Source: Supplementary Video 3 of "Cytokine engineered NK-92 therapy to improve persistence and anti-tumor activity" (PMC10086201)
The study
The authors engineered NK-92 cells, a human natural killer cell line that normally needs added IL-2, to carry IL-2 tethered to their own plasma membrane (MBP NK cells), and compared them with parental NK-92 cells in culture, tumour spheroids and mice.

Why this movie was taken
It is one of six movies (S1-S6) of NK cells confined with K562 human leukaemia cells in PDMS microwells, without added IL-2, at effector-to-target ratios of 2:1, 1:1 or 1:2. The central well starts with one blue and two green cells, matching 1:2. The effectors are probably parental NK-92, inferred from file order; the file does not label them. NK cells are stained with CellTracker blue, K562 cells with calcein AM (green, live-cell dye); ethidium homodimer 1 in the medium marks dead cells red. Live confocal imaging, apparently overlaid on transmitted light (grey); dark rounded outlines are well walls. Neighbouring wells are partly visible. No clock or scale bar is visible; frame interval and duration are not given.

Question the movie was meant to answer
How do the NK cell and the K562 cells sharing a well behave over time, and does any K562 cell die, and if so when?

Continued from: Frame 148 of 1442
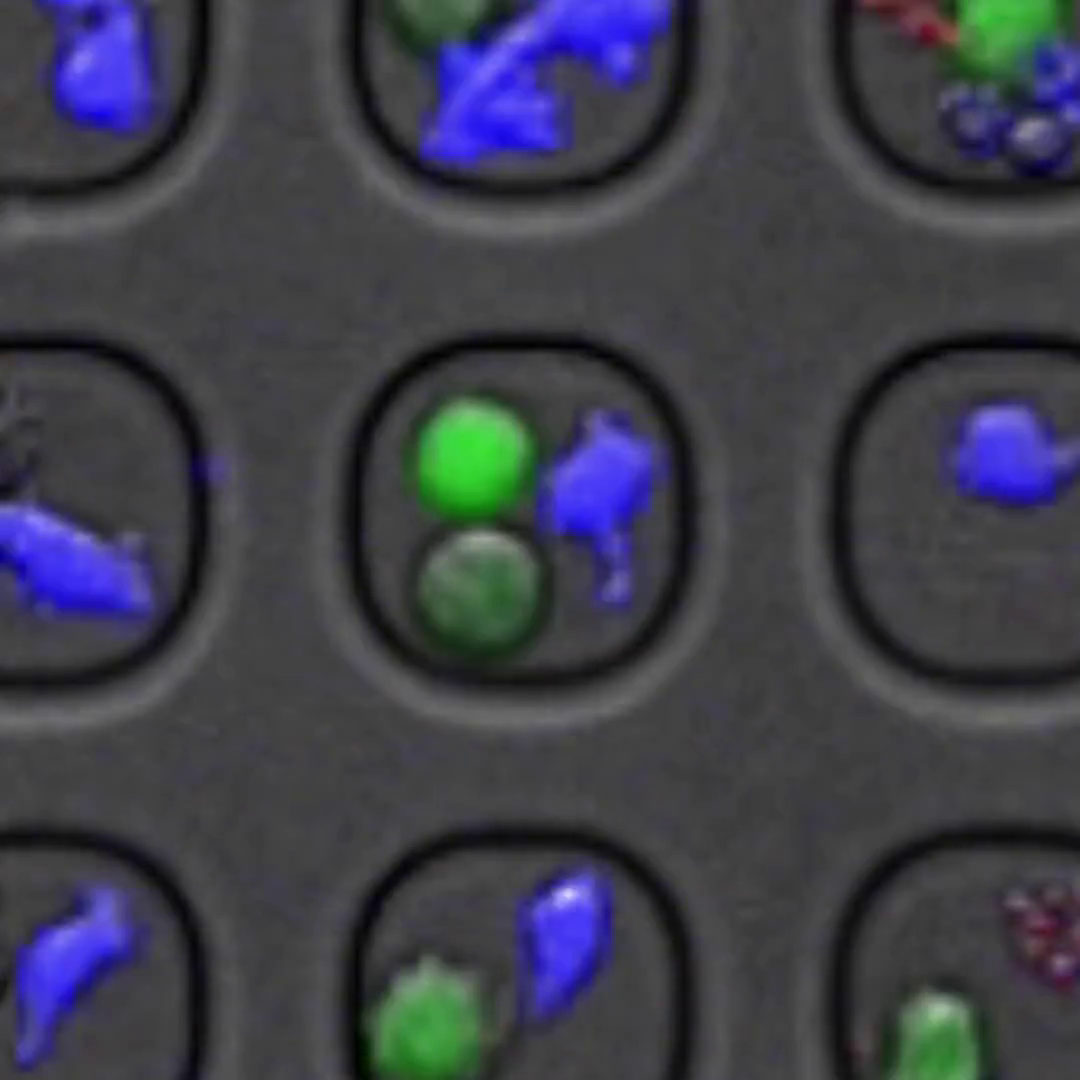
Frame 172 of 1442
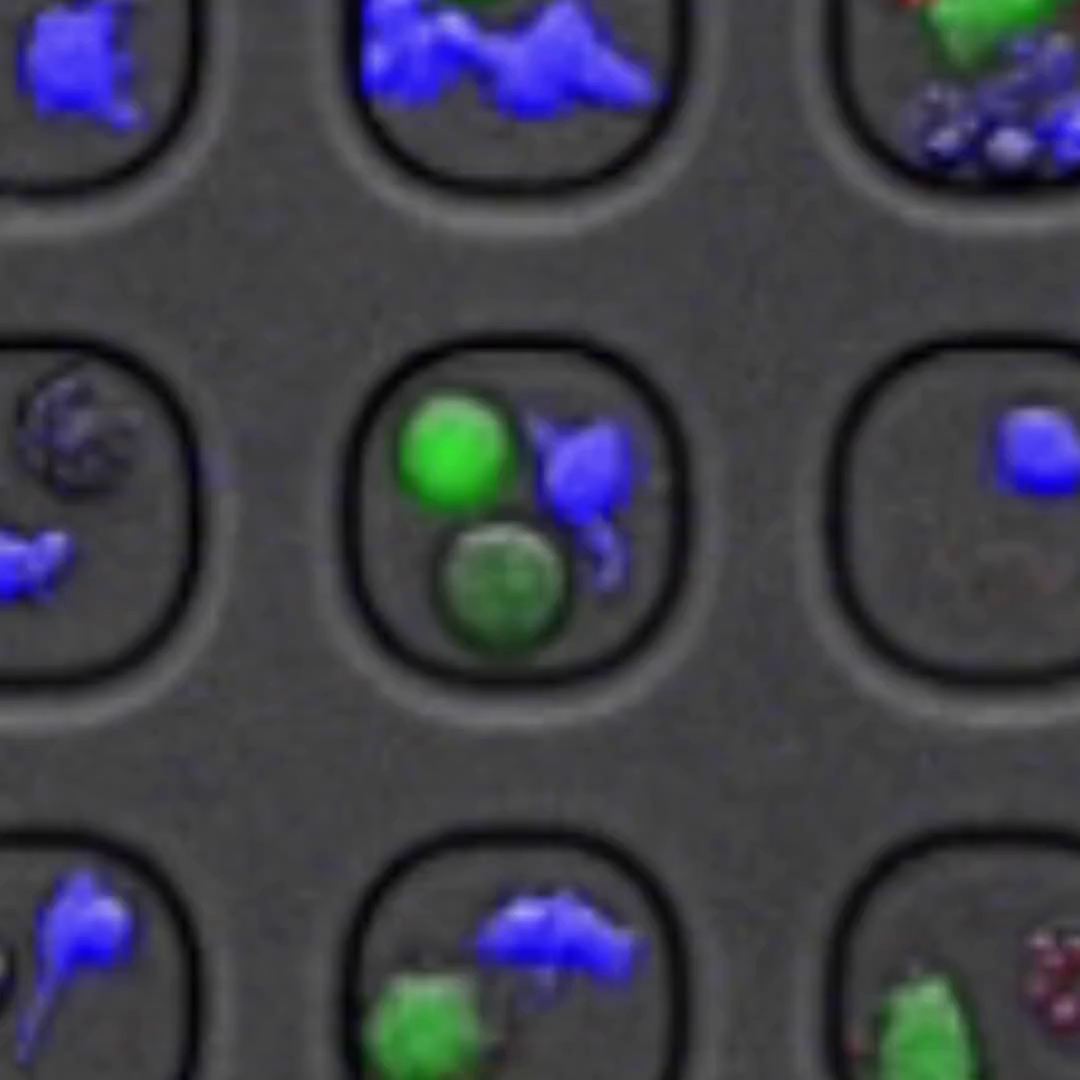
The NK cell has narrowed its competing projections to one slim, pointed protrusion that reaches toward the brighter K562 cell, while its body has rounded up and drawn slightly toward the targets. This probably reflects actin growth concentrating at one site as cortical contraction gathers in the rest. Its tail has bent and thickened but its tip has hardly moved, so the rear probably remains anchored.

The brighter target has shifted away from the protrusion, leaving a small gap, while the dim one has moved toward the NK cell and now lies close to its lower body and tail. That brings a second target within reach by passive displacement as much as by search, but proximity is not a synapse, and no flattened interface is visible. Both targets stay round, calcein-retaining and ethidium-negative.

The NK cells in the well above have rearranged, but their K562 cell is now almost out of view, so its earlier dimming cannot be resolved.

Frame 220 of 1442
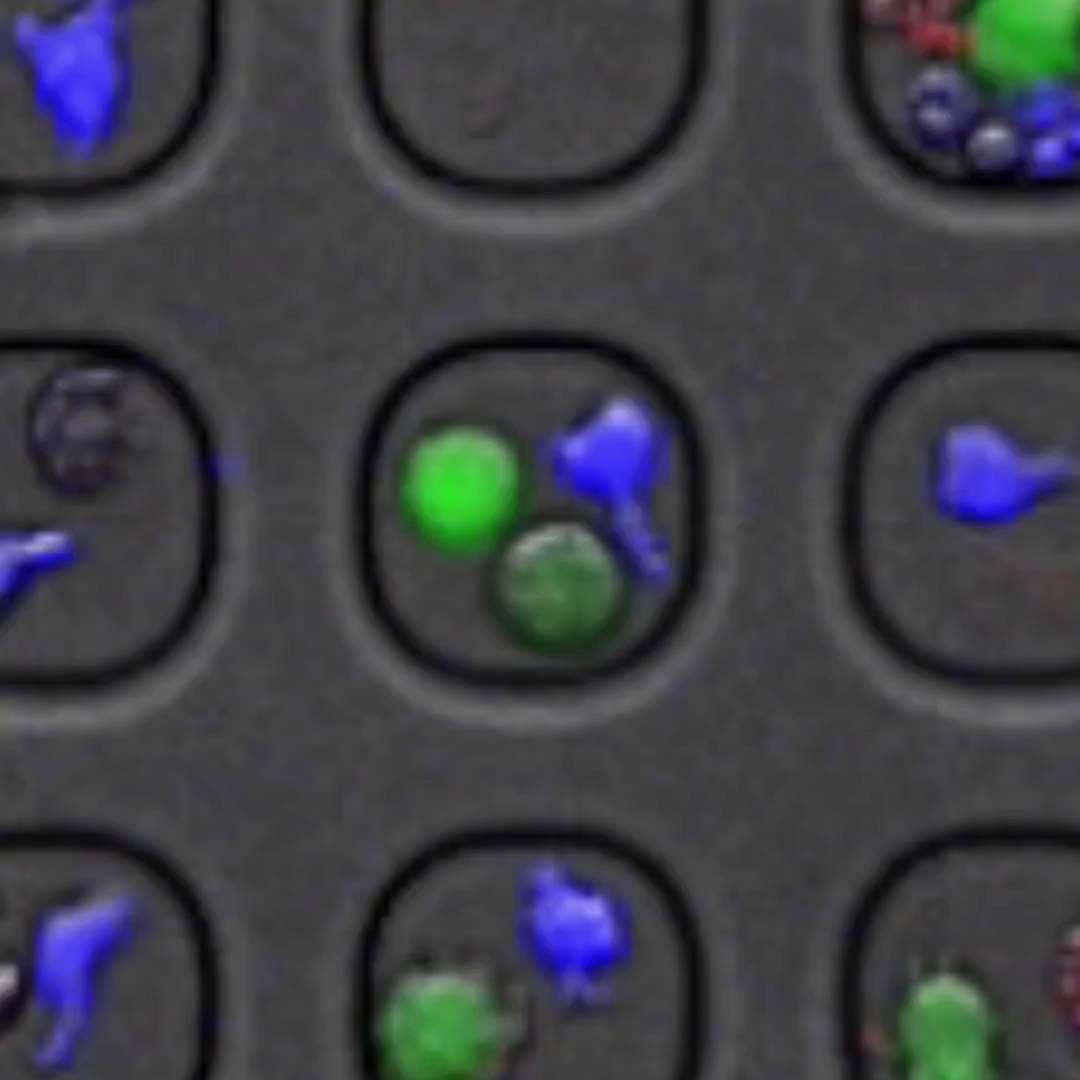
The NK cell is still switching its leading edge rather than building a synapse. Its slim protrusion toward the brighter K562 cell retracted as the body lengthened alongside that target. The body has since become compact again, with a short new point facing the same target across a clear gap. This turnover probably reflects brief actin bursts that are not stabilised by adhesion to the target.

The tail first thinned and beaded with its tip in place, then thickened, straightened and swung toward the well wall, so its anchorage has slipped or been rebuilt. The dim K562 cell moved the same way and now lies against or very near the tail. It may have pushed the tail, or a loose adhesion may have pulled the target along. Rear contact alone does not indicate attack.

The two targets still lie together, round, calcein-retaining and ethidium-negative. The NK cells in the well above have moved out of view with their K562 cell, so its fate cannot be followed here.

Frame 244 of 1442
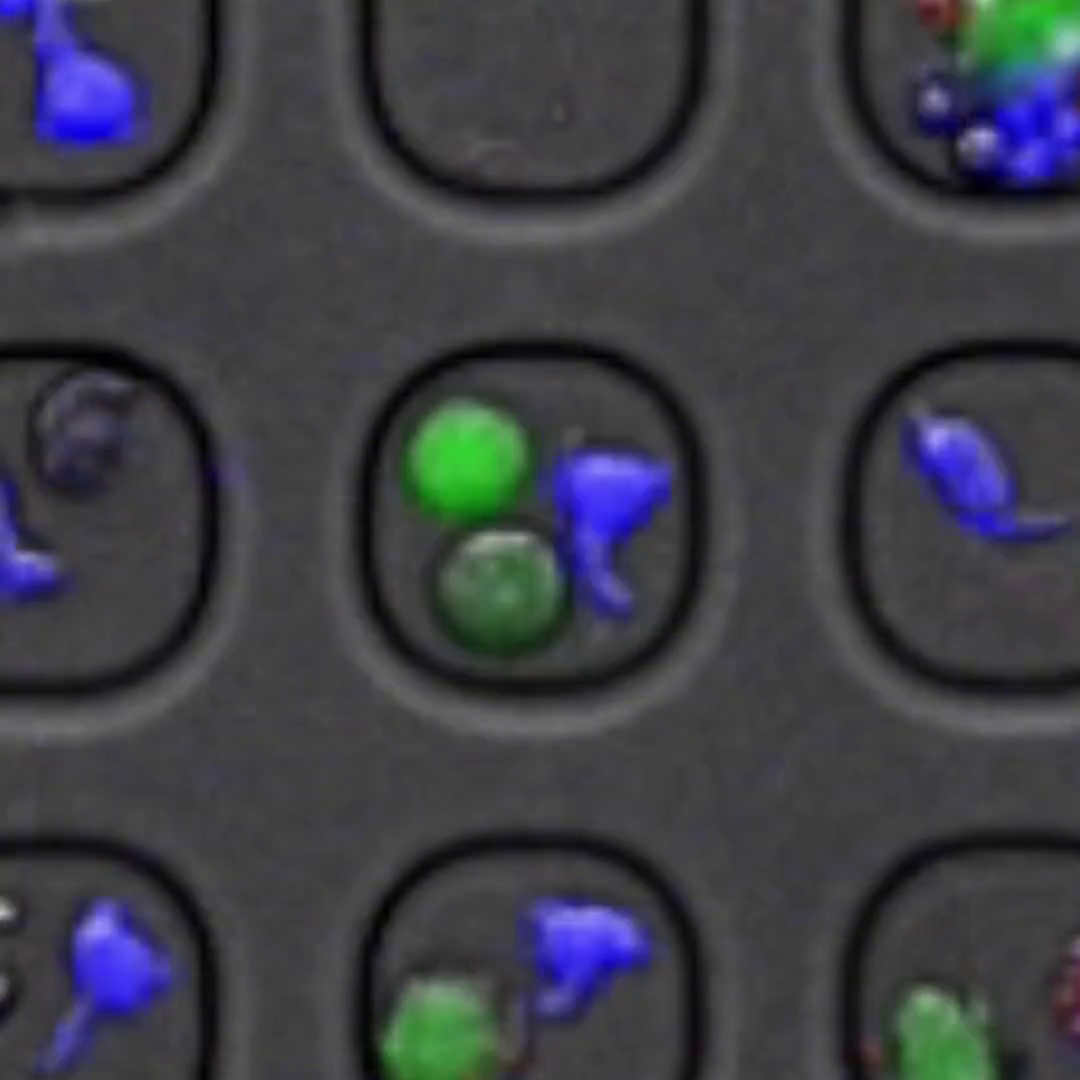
The NK cell is now sliding alongside the dim K562 cell while its front splits between two directions. Its body has moved back toward that target and broadened into a flat front with two corners, one pointing at the brighter K562 cell and the other at the well wall. Two actin-rich protrusions probably compete here, so neither sets a lasting direction. NK cells in neighbouring wells reshaped similarly, including one with no target in view, so this is probably ordinary motility.

The tail has thickened, and with the lower body it now runs along or very near the dim target's side. Both have moved away from the wall, reversing their earlier shared shift. A target merely pushing the tail would not explain this return; the NK cell may have pushed the target, or a loose adhesion may link them.

Neither target is flattened or visibly gripped. Both remain round, calcein-retaining and ethidium-negative, so closer contact has produced no sign of killing.

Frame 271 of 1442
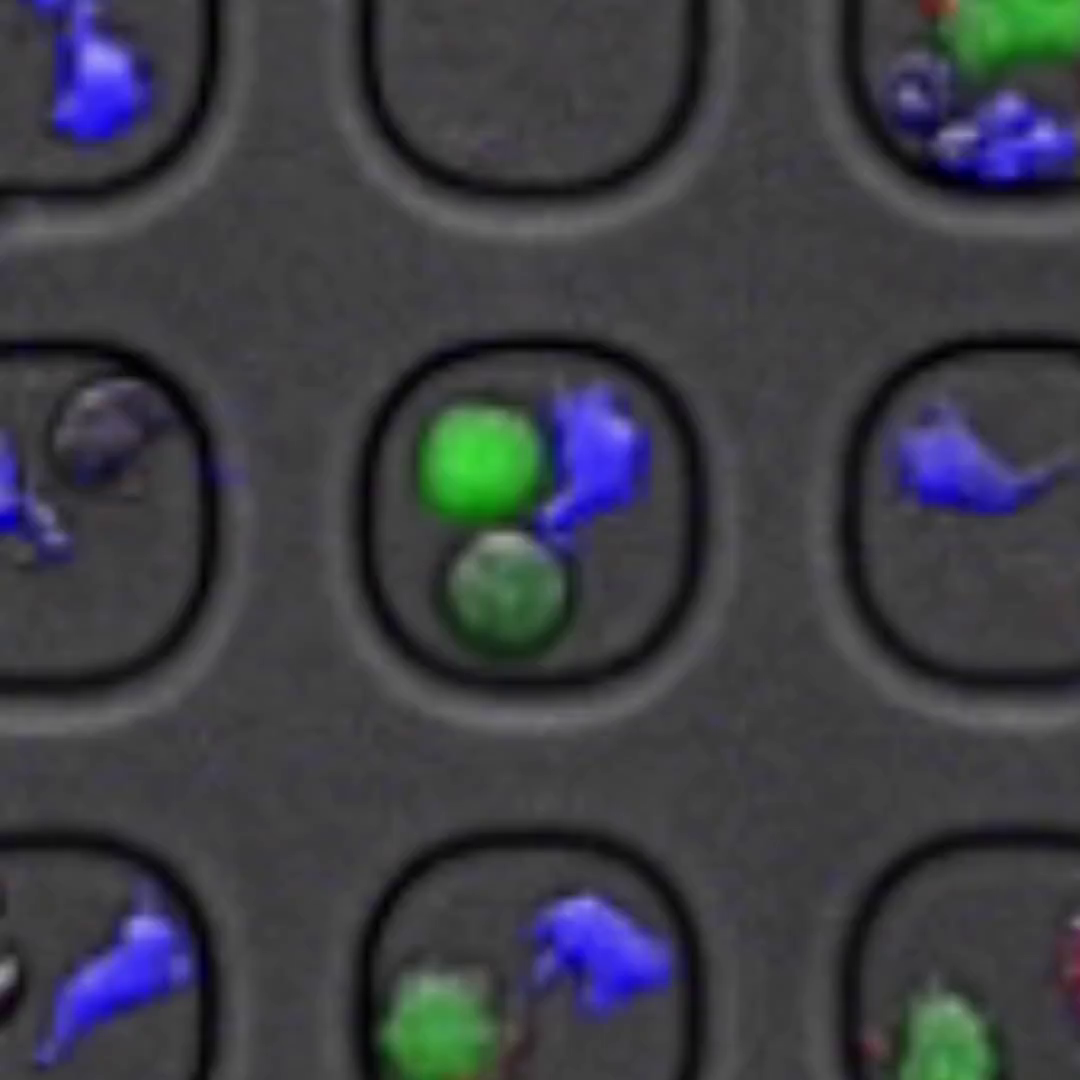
The NK cell has released its rear and crawled up alongside the brighter K562 cell, its closest approach to that target so far. Its body now lies along the target's flank with a ragged front of several small projections, so the split leading edge has resolved into movement up the well. The shortened tail has slid off the dim K562 cell's side and now sits near the cleft between the two targets, probably pulled forward by myosin contraction as rear adhesions let go. The dim target barely moved and did not follow, which weakens the earlier idea that an adhesion linked it to the tail.

The brighter target has shifted slightly toward the NK cell and its outline is squarer. Contact pressure could contribute, but the flattening is not confined to the NK-facing side. The two cells may now touch, making early synapse formation possible, though the ragged, elongated NK cell still looks motile. Both targets keep their calcein and exclude ethidium, so no lethal hit is evident.

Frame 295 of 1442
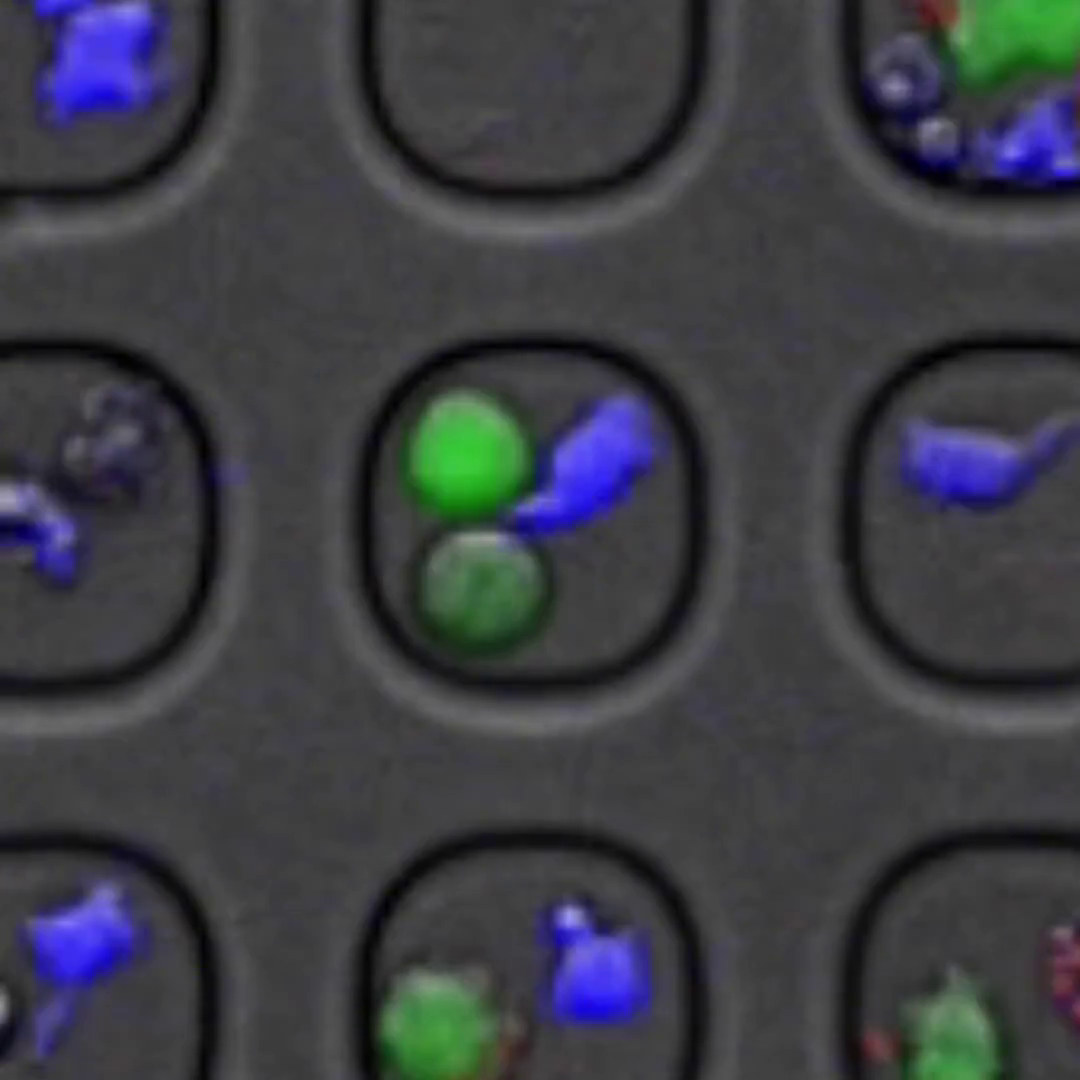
The NK cell has not turned its close approach into a stable synapse; it has pulled its body away from the brighter K562 cell while its rear still reaches between both targets. The ragged front has become a smoother, elongated body pointing toward the well's far corner, probably as competing protrusions retracted and polarity became clearer. Its tapered rear now extends farther into the cleft. Because both K562 cells shifted the same way, a loose adhesion could have drawn the tail along, though it may also have extended actively.

The brighter target has become round again as a gap opened beside the NK body. Its earlier squarer outline was therefore reversible, consistent with light contact pressure or its own cortical changes rather than lasting damage. Both targets keep their calcein and exclude ethidium.

In the adjacent well, a calcein-negative cell has changed from a rounded to a granular, lobed form. It may be fragmenting, but its identity is uncertain, so it cannot be counted as a K562 kill.

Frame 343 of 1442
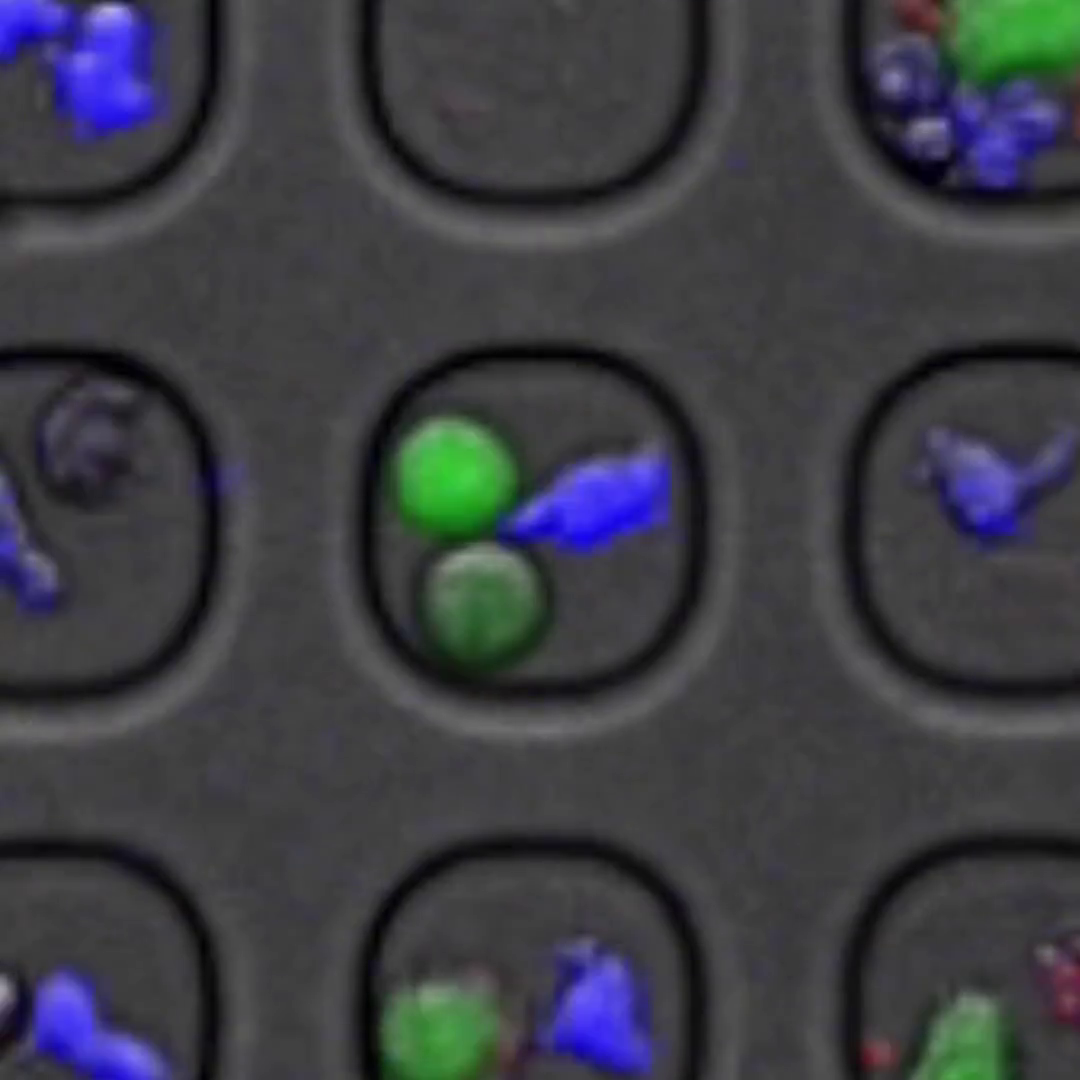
The NK cell keeps its rear moored at the cleft between the two K562 cells while its front searches elsewhere. Its body first gathered into a compact dome with a thin protrusion toward the well wall, then lengthened again along that protrusion, swinging its front away from the far corner. Cortical contraction followed by renewed actin-driven spreading would produce this turn. The tapered tail persisted throughout, so it is probably an adhesive uropod; a narrow rear contact differs from the broad, stable interface expected of a lytic synapse.

The brighter target shifted slightly away from the NK body, while the dim one hardly moved. Both remain round, calcein-retaining and ethidium-negative, so prolonged proximity has not visibly harmed either.

The calcein-negative cell in the adjacent well has regained a rounder outline, though it remains granular, which weakens my earlier suggestion that it was fragmenting; reversible blebbing or a change in orientation or focus is possible.

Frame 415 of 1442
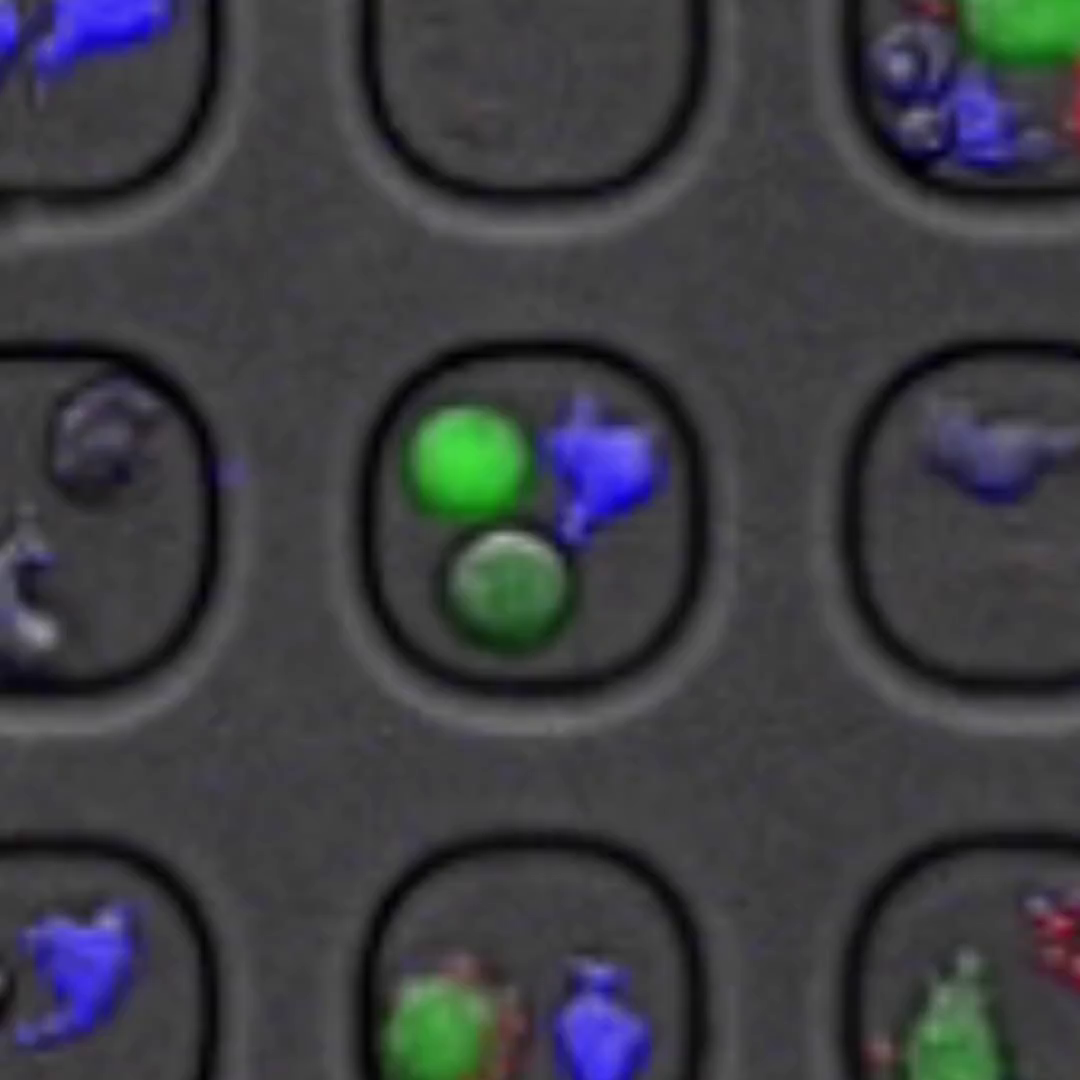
The NK cell has let go of the cleft between the two K562 cells and turned to lie alongside them, so the mooring I described was temporary. Its tapered rear first swung out beside the dim target as the body stretched toward the top of the well. The body then shortened and broadened, sending out small projections toward the wall and well top, and the tail shrank to a stub. Rear release followed by myosin contraction and competing actin protrusions would produce this sequence, which again looks like searching.

Both targets have since shifted toward the NK cell, leaving the brighter one just off a blunt corner of its body and the dim one at or near its tail. The NK cell was not pushing them that way, so drift or weak tethering is more likely. It has not spread against either target, and both stay round, calcein-retaining and ethidium-negative, so repeated close encounters have still produced no visible killing.

